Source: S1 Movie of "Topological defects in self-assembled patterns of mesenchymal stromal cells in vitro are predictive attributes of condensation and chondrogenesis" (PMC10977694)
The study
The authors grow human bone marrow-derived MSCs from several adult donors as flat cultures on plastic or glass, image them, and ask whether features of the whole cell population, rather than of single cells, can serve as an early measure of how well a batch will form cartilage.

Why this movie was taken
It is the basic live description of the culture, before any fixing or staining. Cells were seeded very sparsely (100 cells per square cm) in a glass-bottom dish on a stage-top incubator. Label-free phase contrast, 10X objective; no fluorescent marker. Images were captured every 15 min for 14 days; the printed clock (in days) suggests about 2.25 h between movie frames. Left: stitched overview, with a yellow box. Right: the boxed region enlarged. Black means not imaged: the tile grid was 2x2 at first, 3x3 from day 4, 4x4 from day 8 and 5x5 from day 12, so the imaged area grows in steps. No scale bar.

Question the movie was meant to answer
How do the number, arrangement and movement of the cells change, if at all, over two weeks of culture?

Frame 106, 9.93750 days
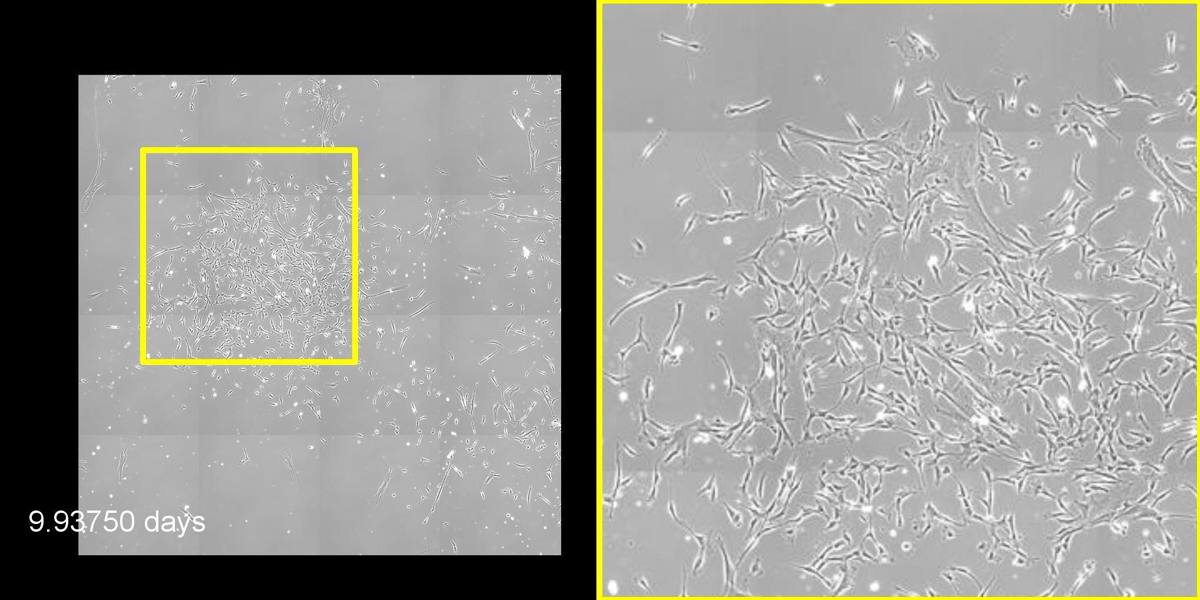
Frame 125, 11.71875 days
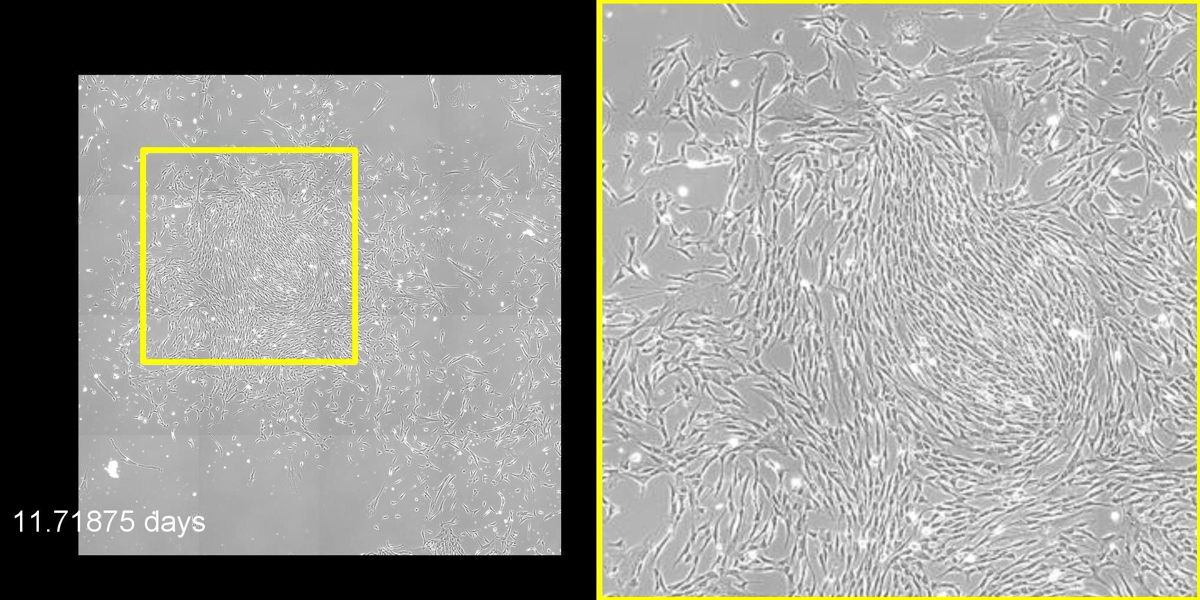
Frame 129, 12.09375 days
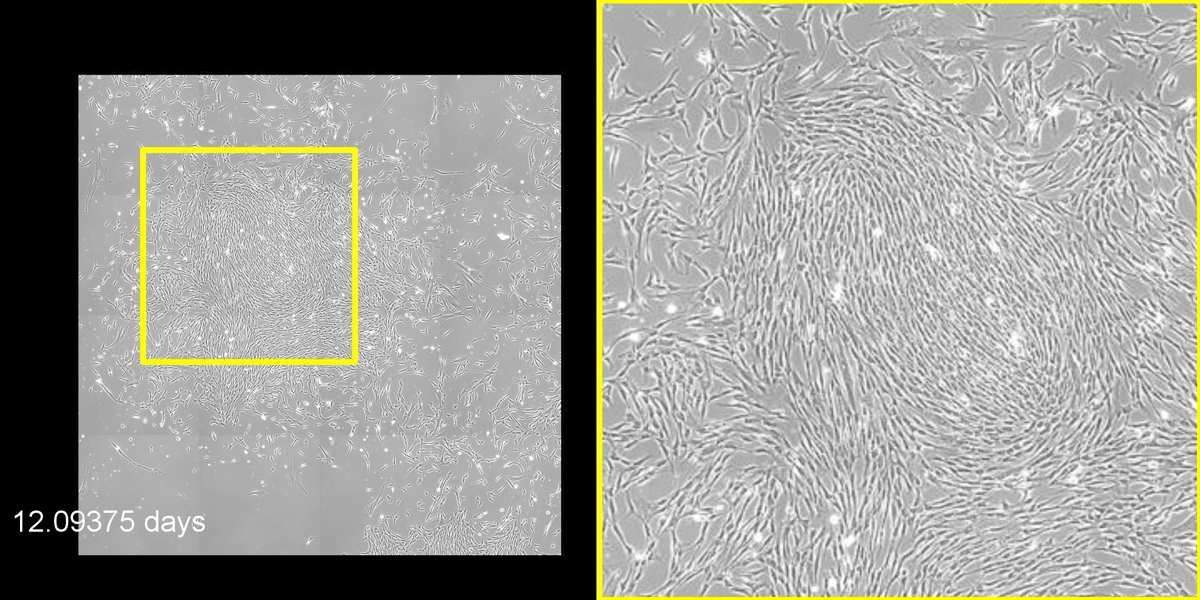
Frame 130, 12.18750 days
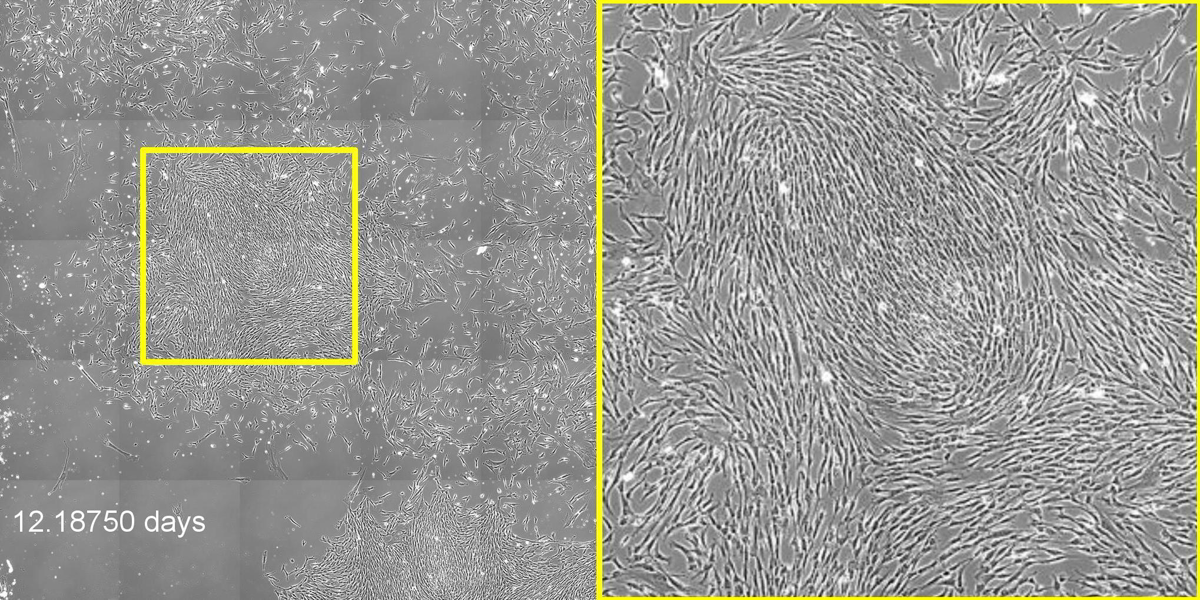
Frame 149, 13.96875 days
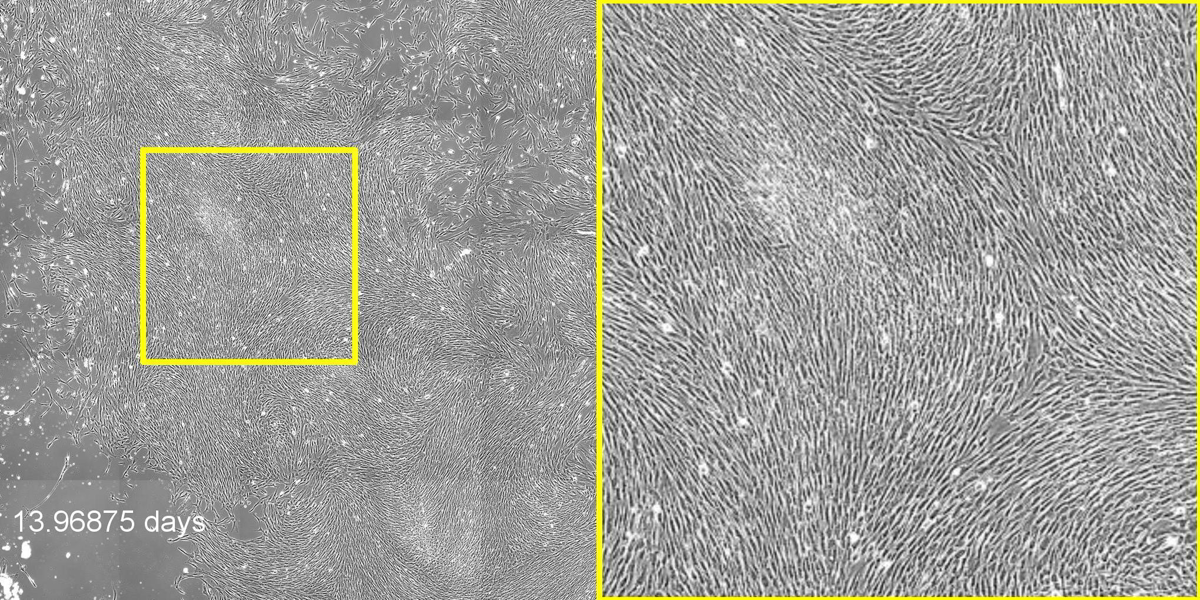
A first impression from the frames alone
The bend opens and the bright patch appears farther up the stream, as if a comet-shaped defect moved toward its tail. Seen: from about day 11.5 to 12.4 rows curve in a U at the stream's lower end, with the first faint patch near it. By day 13.5 to 13.7 that bend has opened into near-vertical rows, and the strong patch lies farther up the stream. Inference: this could be a +1/2 orientation defect drifting toward the tail side of its comet shape and carrying the dense spot with it. In active nematic theory that direction indicates contractile rather than extensile stress, plausible for fibroblast-like cells. Continuity of one patch or one defect is not established.

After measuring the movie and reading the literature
Comet-shaped faults in cell alignment drift tail-first
In one dish of crowded human stromal cells, comet-shaped faults in the cell alignment mostly drifted toward their own tails (30 of 39 tracked), and two of them disappeared and left a bright patch behind, although such patches were not a general feature of the tails.

Once these stromal cells touch, they line up like grain in wood, and the grain has faults. The first reader saw a U-shaped bend open while a bright patch appeared farther up the stream, and guessed that a comet-shaped (+1/2) fault had drifted toward its tail and carried the dense spot.

What could not be tested comes first: forces, myosin, nuclear density and a second dish. One test came out against part of the story. Across 34 tracked +1/2 faults the tail was brighter than the head in 21, no more than chance would give (p=0.24), and brightness did not follow speed [40]. Bright tails are therefore not a general feature here.

The motion itself is real. The bend holds a +1/2 defect in each sampled frame from 123 to 139 [5], confirmed with three windows [24] and in hourly frames [6]. Retiling at frame 130 shifts the view by about (-52,-33) px, so only positions after it are compared [6]. The defect then moves about 80 px left and 28 px up in 20 h [24], with 3.6 px/h toward its tail and 2.6 px/h sideways [19], while two -1/2 neighbours stay within about 10 px [6]. The bend opens because the defect annihilates with a -1/2 on its head side near day 13.2 [24].

In the overview 30 of 39 tracked +1/2 defects move tailward and 9 do not [19]. The early period alone is not significant (13 of 19); the late one is (15 of 18) [23]. Where no gap lay nearby, 17 of 17 moved tailward; near gaps, 11 of 17, with mean speed near zero [40]. This speaks against cells simply filling space, though the split was chosen afterwards. Tail flow of defect 1 has the right sign, but the core is unresolved [18].

Two patches are seen to outlive their defects. Patch 1 lies 80-90 px tailward of its core [32], and from about 13.3 d loops round it hold no net charge, bar one at the noise limit [35]. Patch 2 leads its defect and stays when the defect is lost [17]. Why they form is open.

Tail-first motion is the recognised sign of a contractile active nematic and was shown in C2C12 myoblasts [25], so contractility is a fair but untested inference. The source paper shows aggregates at +1/2 defects in fixed samples; Fig 2 has one clear tailward example [28], while Fig 3 shows no consistent offset [42]. In the parts read it does not track defects [7,8,14,16]. What remains new is the cell type, in one dish, plus two lingering patches.

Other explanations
1. Colony filling free space. For: both named tails point toward closing gaps, and patch 2 stops near gap closure. Against: for the population the reverse holds, gap-free 17 of 17 tailward, gap-near 11 of 17 with mean near zero [40]. About 0.15 as main cause of the bias; about 0.25 as a contributor for defect 2.
2. Elastic attraction of opposite defects. For: both end by annihilation; defect 2's last partner lay on its tail side. Against: defect 1's partner lay on its head side. It acts in the last hours; 0.1 as main cause.
3. Retiling or stage drift. One real jump at frame 130; after it -1/2 references are near still and axis permutation removes common drift [6,23]. <0.03.
4. Early faint spot and later patch 1 are different patches: 0.3; continuity before 12.7 d is weak.
5. Patch brightness is thickness, focus or shading rather than density: cannot be settled without nuclei; 0.2.
6. The two patches are where cells were already densest (colony centres), unrelated to defect motion. Supported by the null population test [40]; 0.4.

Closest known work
PMC10019763 (opened at passages [25]), C2C12 myoblasts: nearest. Same: +1/2 defects move tail first, flow at the core toward the tail, loss by annihilation at ~20 um/h (350 defects, three experiments); RPE1 also called contractile. Differs: build-up and layering at the head of stationary defects. New here: the cell type (human bone-marrow MSC), and two patches tailward of moving defects that outlive them.
PMC8337086 (opened at passages [38]), mesothelial cells: cells flow to the core from both sides and density rises; defects move only ~1 um/h.
PMC10372565 (opened at passages [39]), fibroblasts on ridges: accumulation at positive defects is common, not universal; defects imposed.
PMC9929493 (not opened, abstract in [21]): theory of +1/2 self-propulsion.
PMC10977694 (source, opened): aggregates at +1/2 in fixed samples.

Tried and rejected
General claim that patches build in the tails of +1/2 defects: tested and not supported (21 of 34, p=0.24) [40]; dropped from title and main claim. End-state bright peaks as a test of patches far from defects: 17 peaks lie 48-280 px from a +1/2, not interpretable because many are weak [40], and the random-point median is 123 px [32]. Whole-frame phase correlation: cells decorrelate [3]. Single-window PIV: noisy [13]; replaced by pooled correlation, known-shift control 5.00 vs 4.96 [18]. My first reading that defect 1 went head-first into the -1/2: rejected by tracking against reference defects [6,24]. Searches [22,26,27,33,34,36,37] added nothing closer than PMC10019763.

